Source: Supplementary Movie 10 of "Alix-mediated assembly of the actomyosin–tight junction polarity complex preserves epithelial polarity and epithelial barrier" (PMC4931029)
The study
The authors made Alix knockout mice and examine the epithelium of the choroid plexus and the ciliated ependyma lining the brain's lateral ventricles, to learn what Alix does in these cell layers.

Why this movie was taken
It is part of an ex vivo test of ependymal cilia function. A 200 µm vibratome coronal brain slice from a 1-month-old Alix-/- mouse was placed in prewarmed phenol red-free DMEM/F12 mixed with 1 µm fluorescent latex beads (green), which serve as tracers of fluid movement. Filmed by fluorescence on a Nikon C1si confocal; the methods give a 60x objective. The grey image is probably transmitted light showing the slice, but this is not stated. Single panel, 200 frames. No labels, clock or scale bar; frame interval and pixel size are not given. The matching wild-type slice is a separate movie (Movie 9). The genotype is taken from the caption and file order, as nothing is printed in the frames.

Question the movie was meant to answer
How do the beads move in the fluid near the ventricular wall of an Alix-/- slice, in speed and direction?

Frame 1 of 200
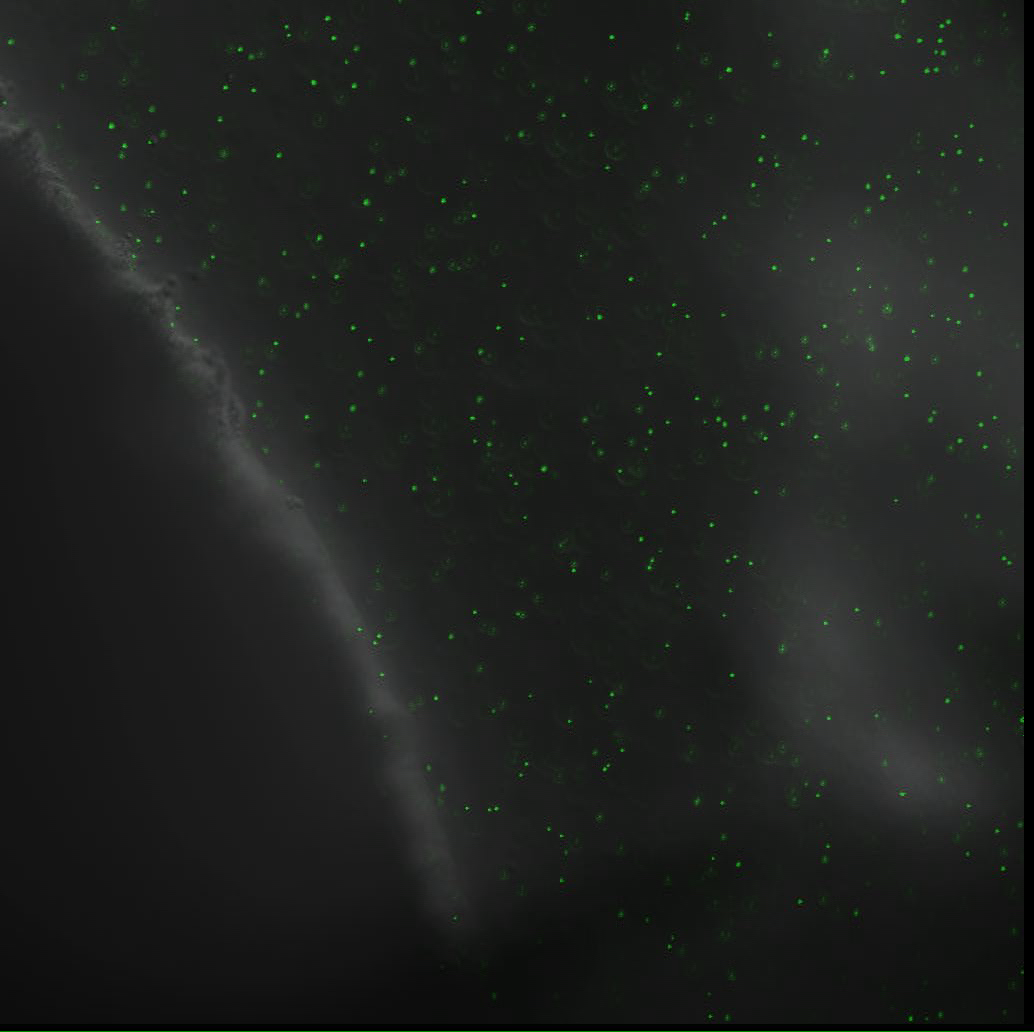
The ependyma, a single layer of multiciliated cells lining the lateral ventricle, normally drives cerebrospinal fluid along the brain surface. In wild-type ependyma, each cell carries a tuft of motile cilia whose basal bodies share one orientation, and neighbouring cells align with each other, so their dynein-powered strokes add up to a directed stream, fastest near the wall. That alignment depends on polarity cues and on an apical actin network tied to cell junctions. Alix, a scaffold best known for its work with the ESCRT membrane-scission machinery, is missing here, so the test is whether its loss weakens or misdirects this stream.

The cut ventricular wall runs obliquely as a pale band, with dense, probably brain, tissue behind it and open fluid in front. Its surface is ragged along one stretch and smoother along another, which could be ependymal structure or cutting damage; individual cilia are not resolved. The blurred masses across the fluid may be out-of-focus tissue, perhaps the opposite wall or choroid plexus.

The beads are dispersed through the fluid, including right beside the wall, with no obvious large clumps; ringed ones lie out of focus, at other depths. So tracers can report flow near the cilia, but one frame shows neither speed nor direction. Later motion must be separated from Brownian jitter and bulk drift.

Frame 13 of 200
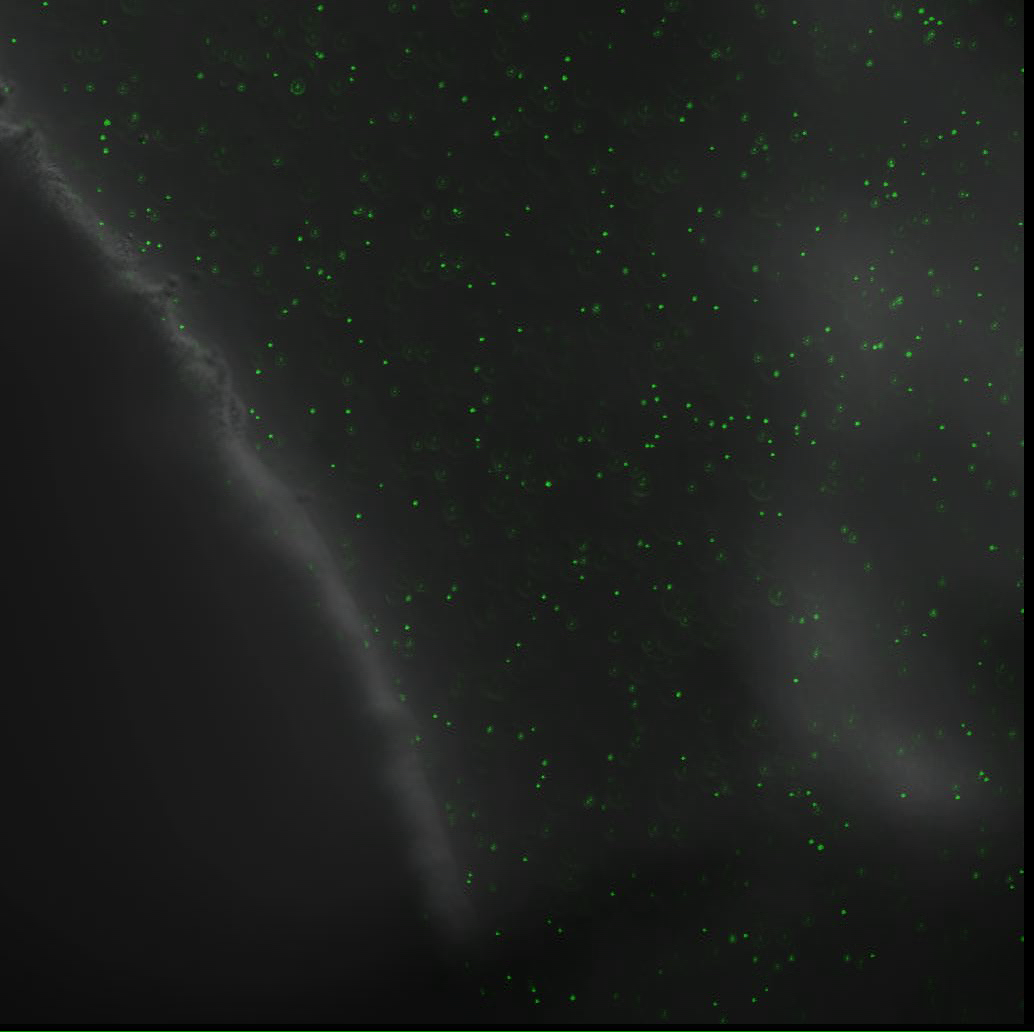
The Alix-deficient ependyma produces no visible fast stream along its surface, yet the fluid around it is not still: it already drifts apart in opposite directions. Past the free tip, beads across the gap share one steady course outward and away from the wall, covering about eight bead diameters in 12 frames, and beads over the lower blurred tissue go about five the same way. High up, beyond the upper blurred tissue, nearly all creep the opposite way by about three. Between these regions upper mid-fluid beads slip only one or two, toward the wall.

Beads beside the ragged stretch, including a recognisable trio, move a diameter or so on average. Those within six or so diameters of the smoother wall do move toward the tip, but no faster than open fluid at that level, whereas aligned cilia should make this layer fastest.

Such ordered drift on top of Brownian jitter points to bulk flow, probably convection, though cilia outside this plane could feed it. Paralysed or sparse cilia, misaligned strokes that cancel, or cutting damage could each explain the missing wall stream. Without resolved beating or a frame interval, it cannot yet be pinned on Alix loss.

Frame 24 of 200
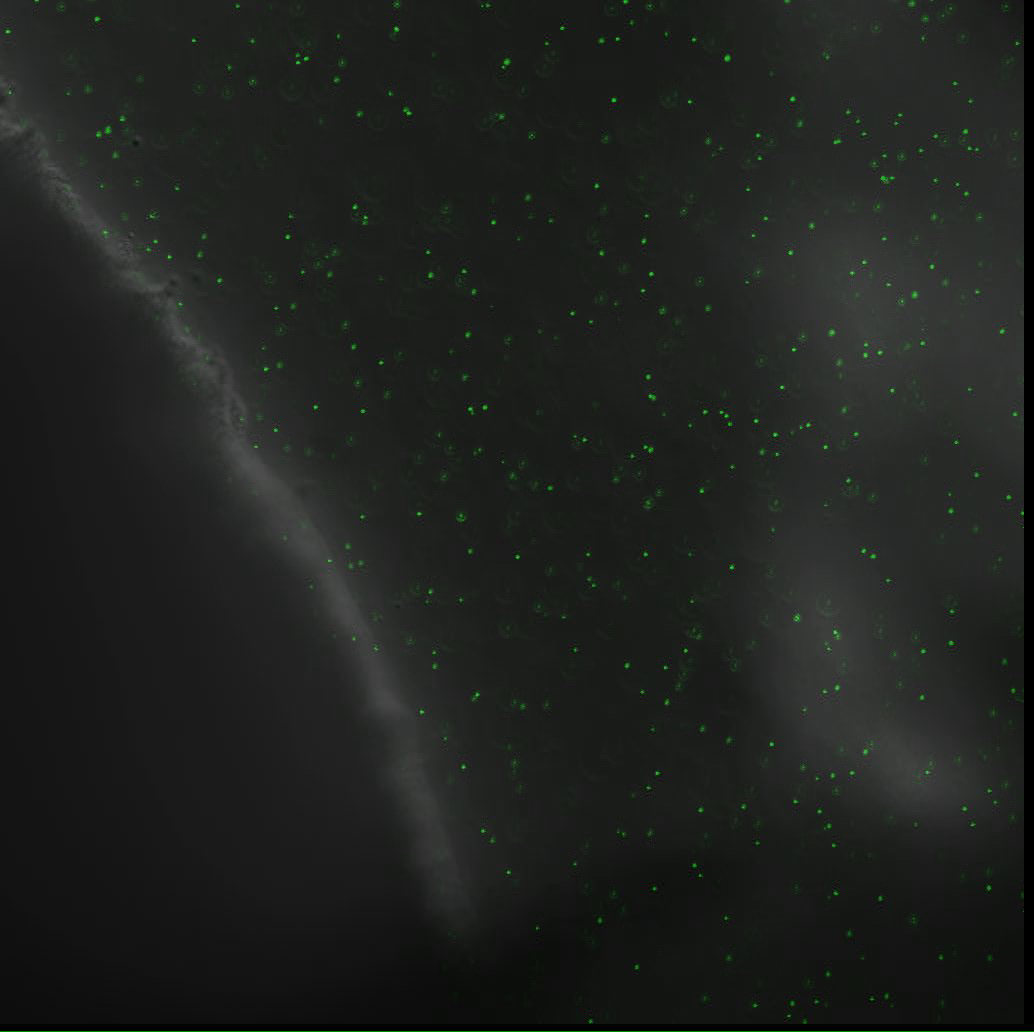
The fluid beside the Alix-deficient ependyma keeps parting in two, with no fast stream hugging the wall. It moves most beyond the free tip, where beads travel about eight diameters in 11 frames, outward and away from the wall. Beside the blurred tissue across the fluid, a bead pair and a single bead move steadily some five diameters the same way, while beads high beyond the upper blurred tissue creep about three in the opposite direction. A bright bead in mid-fluid barely moves, and beads near the ragged stretch shift only slightly.

Bulk fluid creeping past a passive surface would look like this, because friction holds back the layer beside the wall; well-aligned cilia should instead make that layer fastest. The drift could be convection or, if the blurred tissue is ependyma or choroid plexus, ciliary flow generated there.

Along the smoother wall the few traceable beads gain no lead either: those near its lower end go about five diameters toward and past the tip, and those farther up hardly move along the wall. Weak or misaligned beating could still be hidden in so slow a flow.

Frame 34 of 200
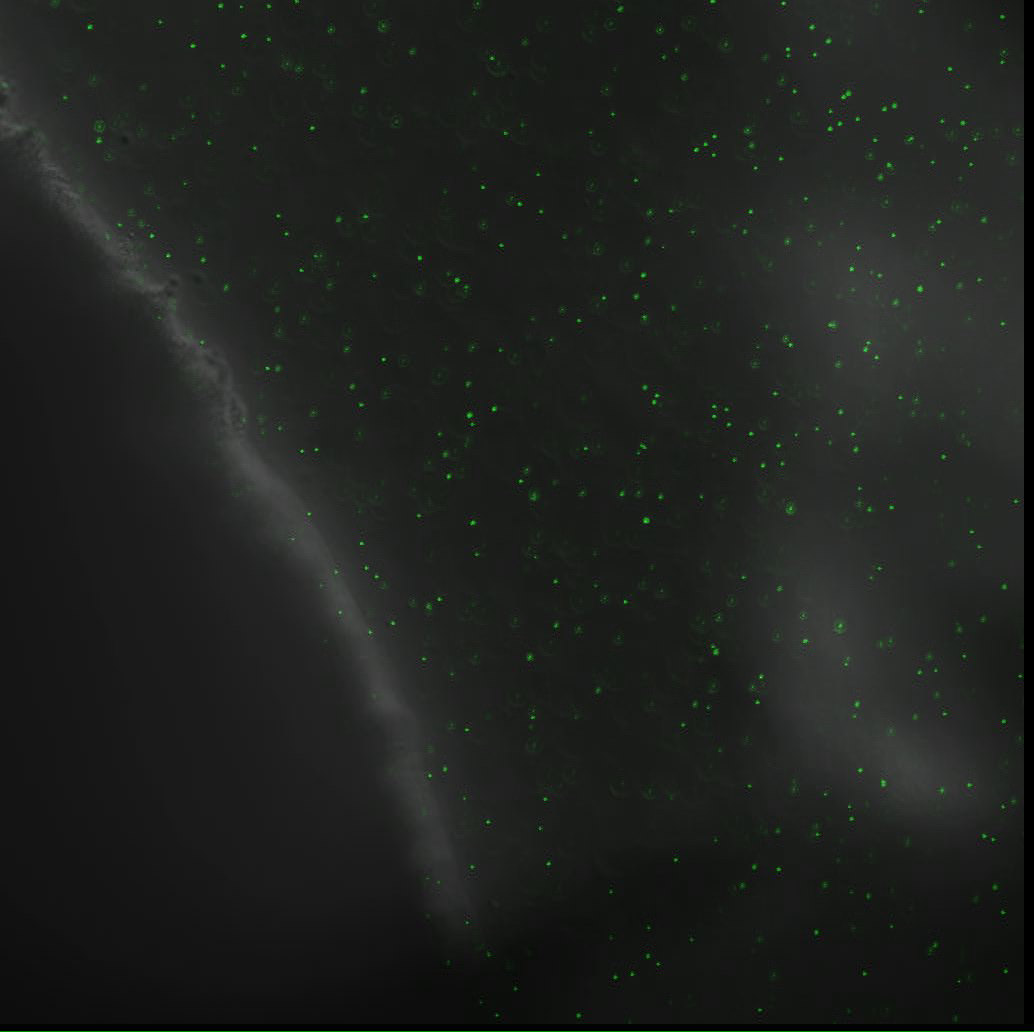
The Alix-deficient ependyma still sets up no visible fast stream, and the fluid keeps its slow, parting drift. Two beads beside the ragged wall hold almost the same position and spacing for 10 frames. By contrast, a bright bead and a pair beside the blurred tissue creep steadily toward the level of the tip, by roughly four to five bead diameters, and beads beyond the tip go about seven outward. High beyond the upper blurred tissue, beads again go two or three diameters the other way. This persistent drift far from the wall fits bulk flow better than a stream driven from the ragged stretch.

The pair also changes its spacing and orientation as it travels, probably because thermal motion or local shear acts on top of the drift. A mid-fluid bead moves about three diameters the same way and sharpens, so it has also changed depth.

The few traceable beads close to the lower smoother wall move about five diameters toward and past the tip, slower than fluid farther out. Cilia pumping strongly there should give them the lead, so only weak or uncoordinated beating remains plausible.

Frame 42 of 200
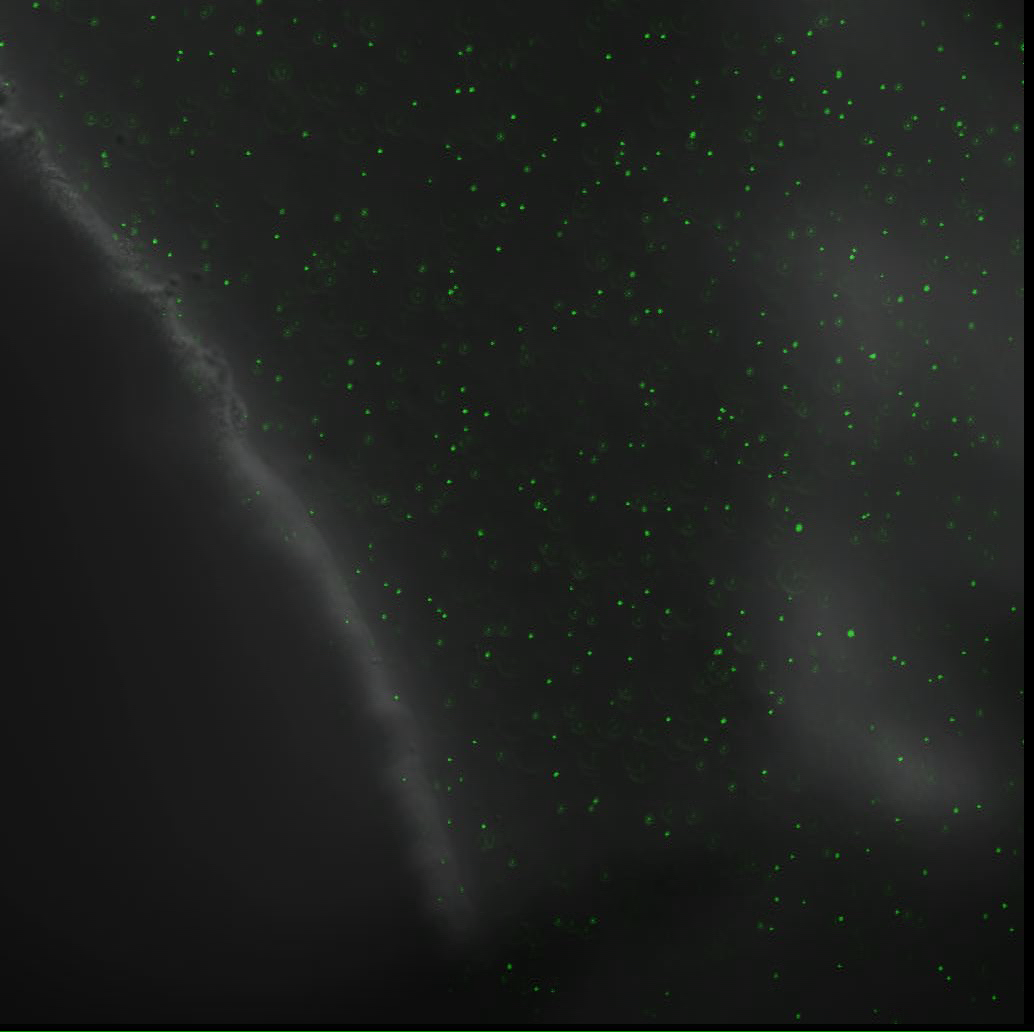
The Alix-deficient ependyma still generates no visible fast flow along its ragged stretch, where two beads hold nearly the same position and spacing over these 8 frames. Around it the local drifts form one larger pattern. A row of three in mid-fluid, level with the smoother wall, creeps about two bead diameters toward the level of the tip and slightly away from the wall; beyond the tip, beads move about six the same way. Farther up the ventricle, several beads instead shift one to three diameters toward the wall, and those beyond the upper blurred tissue two or three back up the ventricle. Fluid leaving a nearly still middle in several directions would fit a weak circulation in the bath better than one aligned ciliary stream, although feeble or misaligned beating could also contribute.

Two beads near the blurred tissue drift a few diameters and sharpen from rings to bright points while the wall's focus stays the same, so they probably moved through depth by settling or vertical flow.

Beads near the smoother wall shift only about one to three diameters, less than those beyond the tip, so the cells there show no strong pumping.

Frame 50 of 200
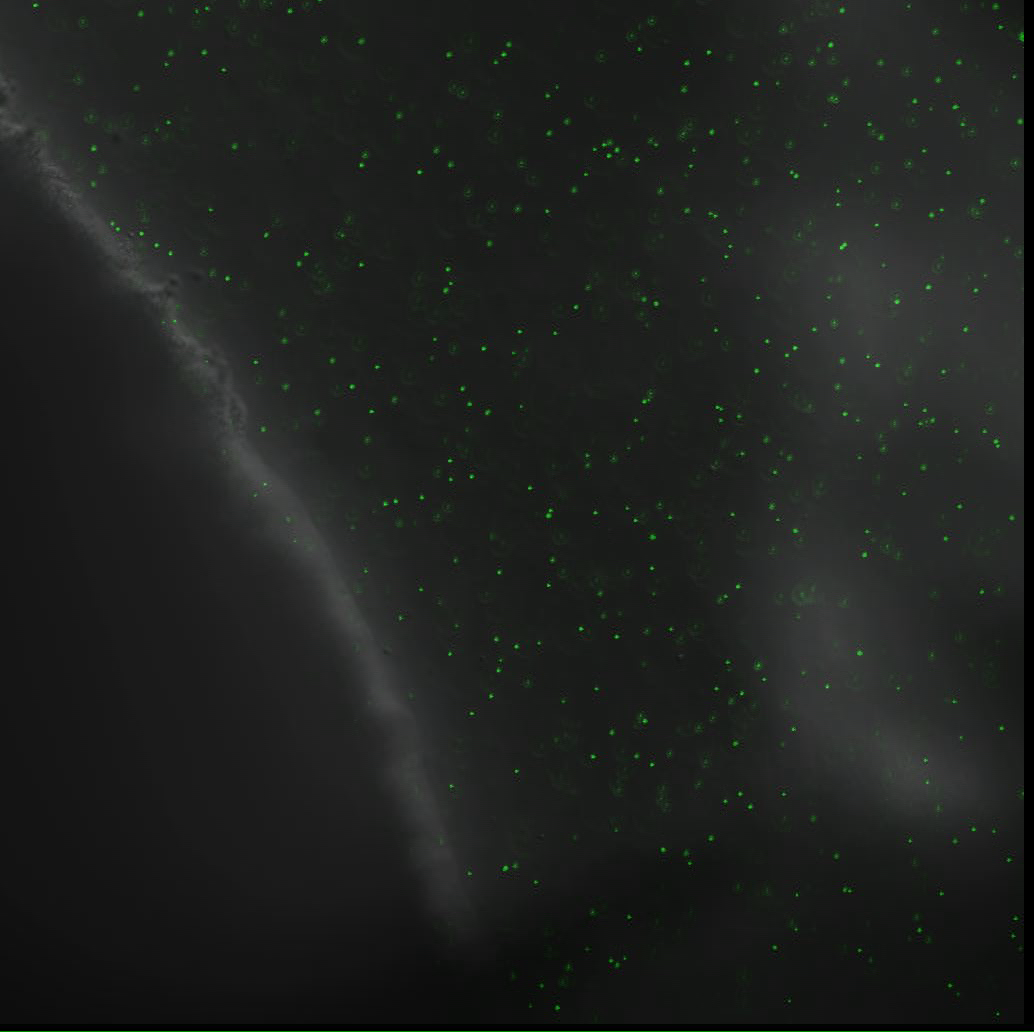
The fluid beside the Alix-deficient ependyma keeps its parting drift, still without a visible fast near-wall stream. Farther up the ventricle, several beads, including a mid-fluid cluster, creep about two bead diameters toward the wall, and those beyond the upper blurred tissue two or three back up the ventricle. Nearer the tip, beads instead drift away from the wall and past the tip: one by the blurred tissue moves about three diameters, another in the fluid about five, and those beyond the tip about six, without sudden jumps. Beads beside the ragged wall barely move.

A bead near the tip moves about three diameters outward and past it over the last five frames while sharpening, so fluid near the wall's end does move, though gradually and no faster than fluid in the gap.

Because beads leave this plane's quiet middle on several sides at once, fluid must be arriving from another depth. Slow bath circulation would do this; cilia out of view or weak pumping along the wall could draw a similar return flow, so the pattern does not rule out residual beating.

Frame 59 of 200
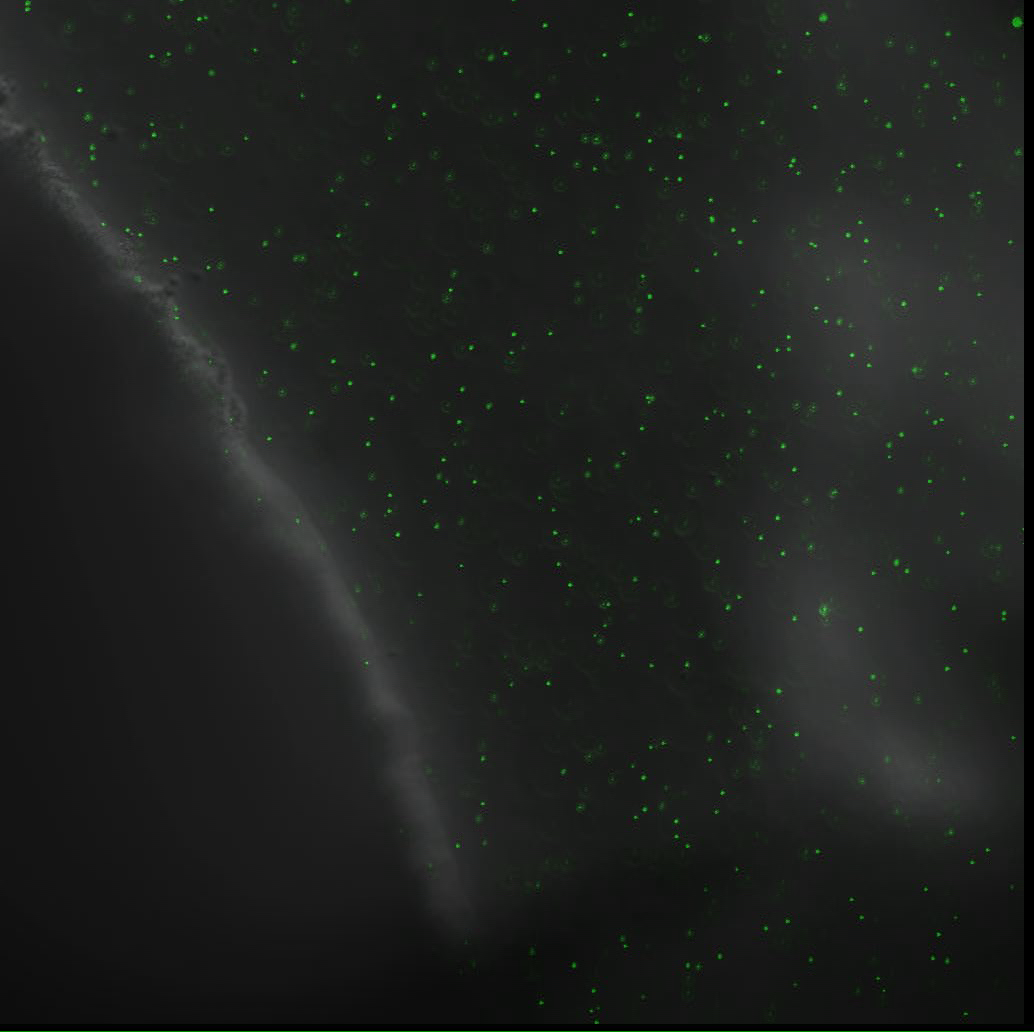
The fluid near the free tip of the Alix-deficient wall drifts slowly but steadily, and neighbouring beads largely agree in direction. A bead pair just off the tip, a pair in mid-fluid and a bright bead beside the blurred tissue each move about four to six diameters in 9 frames, past the tip and away from the wall, without bursts. The tip pair travels as far as the distant beads, so fluid a little way off the tip is mobile, while recognisable beads at the ragged stretch shift only about a diameter. Nearer the lower smoother wall itself, a traceable bead goes only about three.

Shared drift across the gap that slackens toward the tissue fits slow bath circulation held back by friction. Strong ciliary pumping should speed up this surface layer instead, although a feeble contribution could be hidden.

High beyond the upper blurred tissue, beads move about three diameters the opposite way. The mid-fluid pair spreads apart, probably through Brownian motion or shear. Over the blurred tissue, a large ringed object sharpens to a bright core, so it has changed depth, and it is probably a bead clump.

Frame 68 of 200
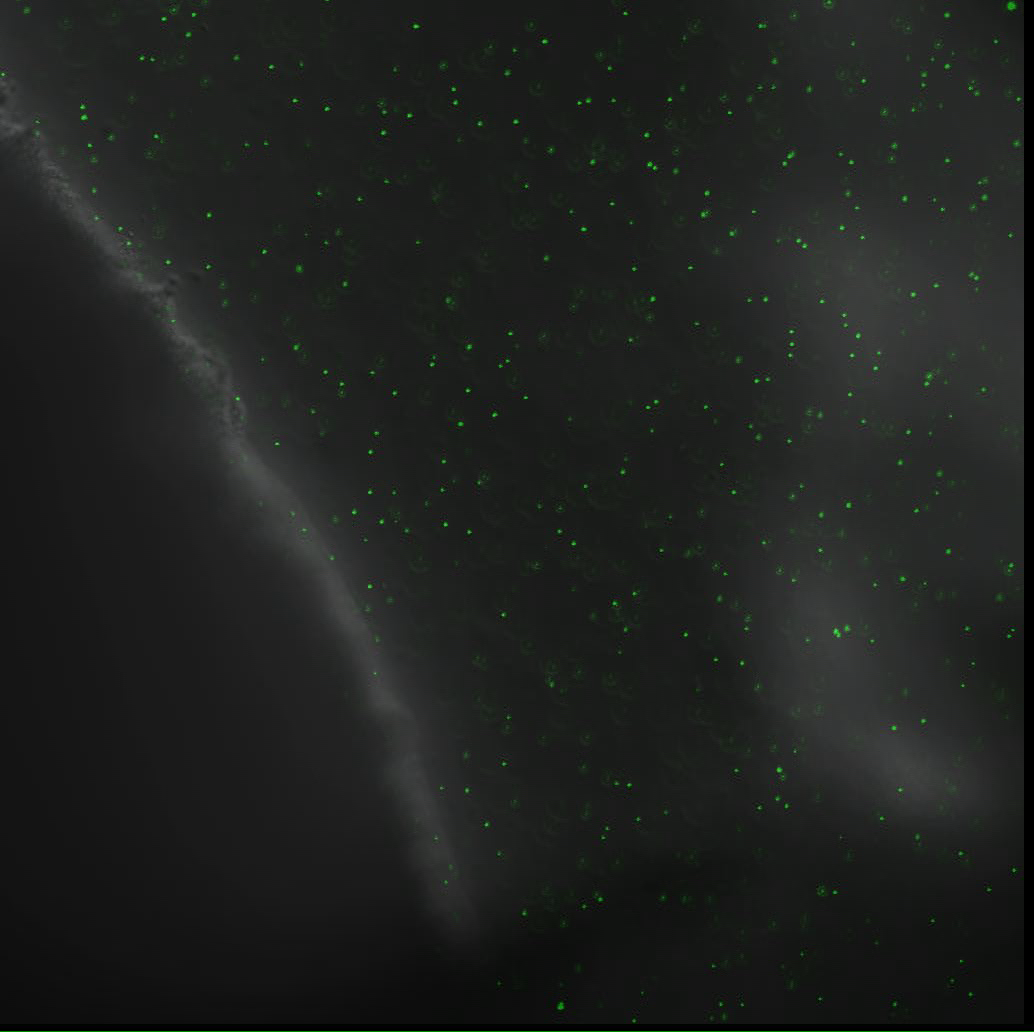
The fluid beside the Alix-deficient ependyma continues to creep without a fast wall stream, and large, easily recognised objects confirm that its drift splits. Over the lower blurred tissue, the large clump moves about four bead diameters past the level of the tip and away from the wall, in small even steps. Farther up the same side, a large bright object goes about two to three diameters the opposite way, as do essentially all beads around it. Beads beside the ragged stretch again shift only one or two diameters.

Opposite drifts on either side of a nearly still zone suggest fluid spreading from another depth, as in slow thermal convection; cilia working outside this focal plane could also feed it. Aligned strokes of this ependyma would not readily explain it.

The clump resolves into separate bright points as it drifts, supporting my guess that it is several beads. The few traceable beads on the smoother wall slip about two or three diameters toward the tip, less than beads in the gap at the tip's level, which go six. The wall cells therefore give them no extra push.

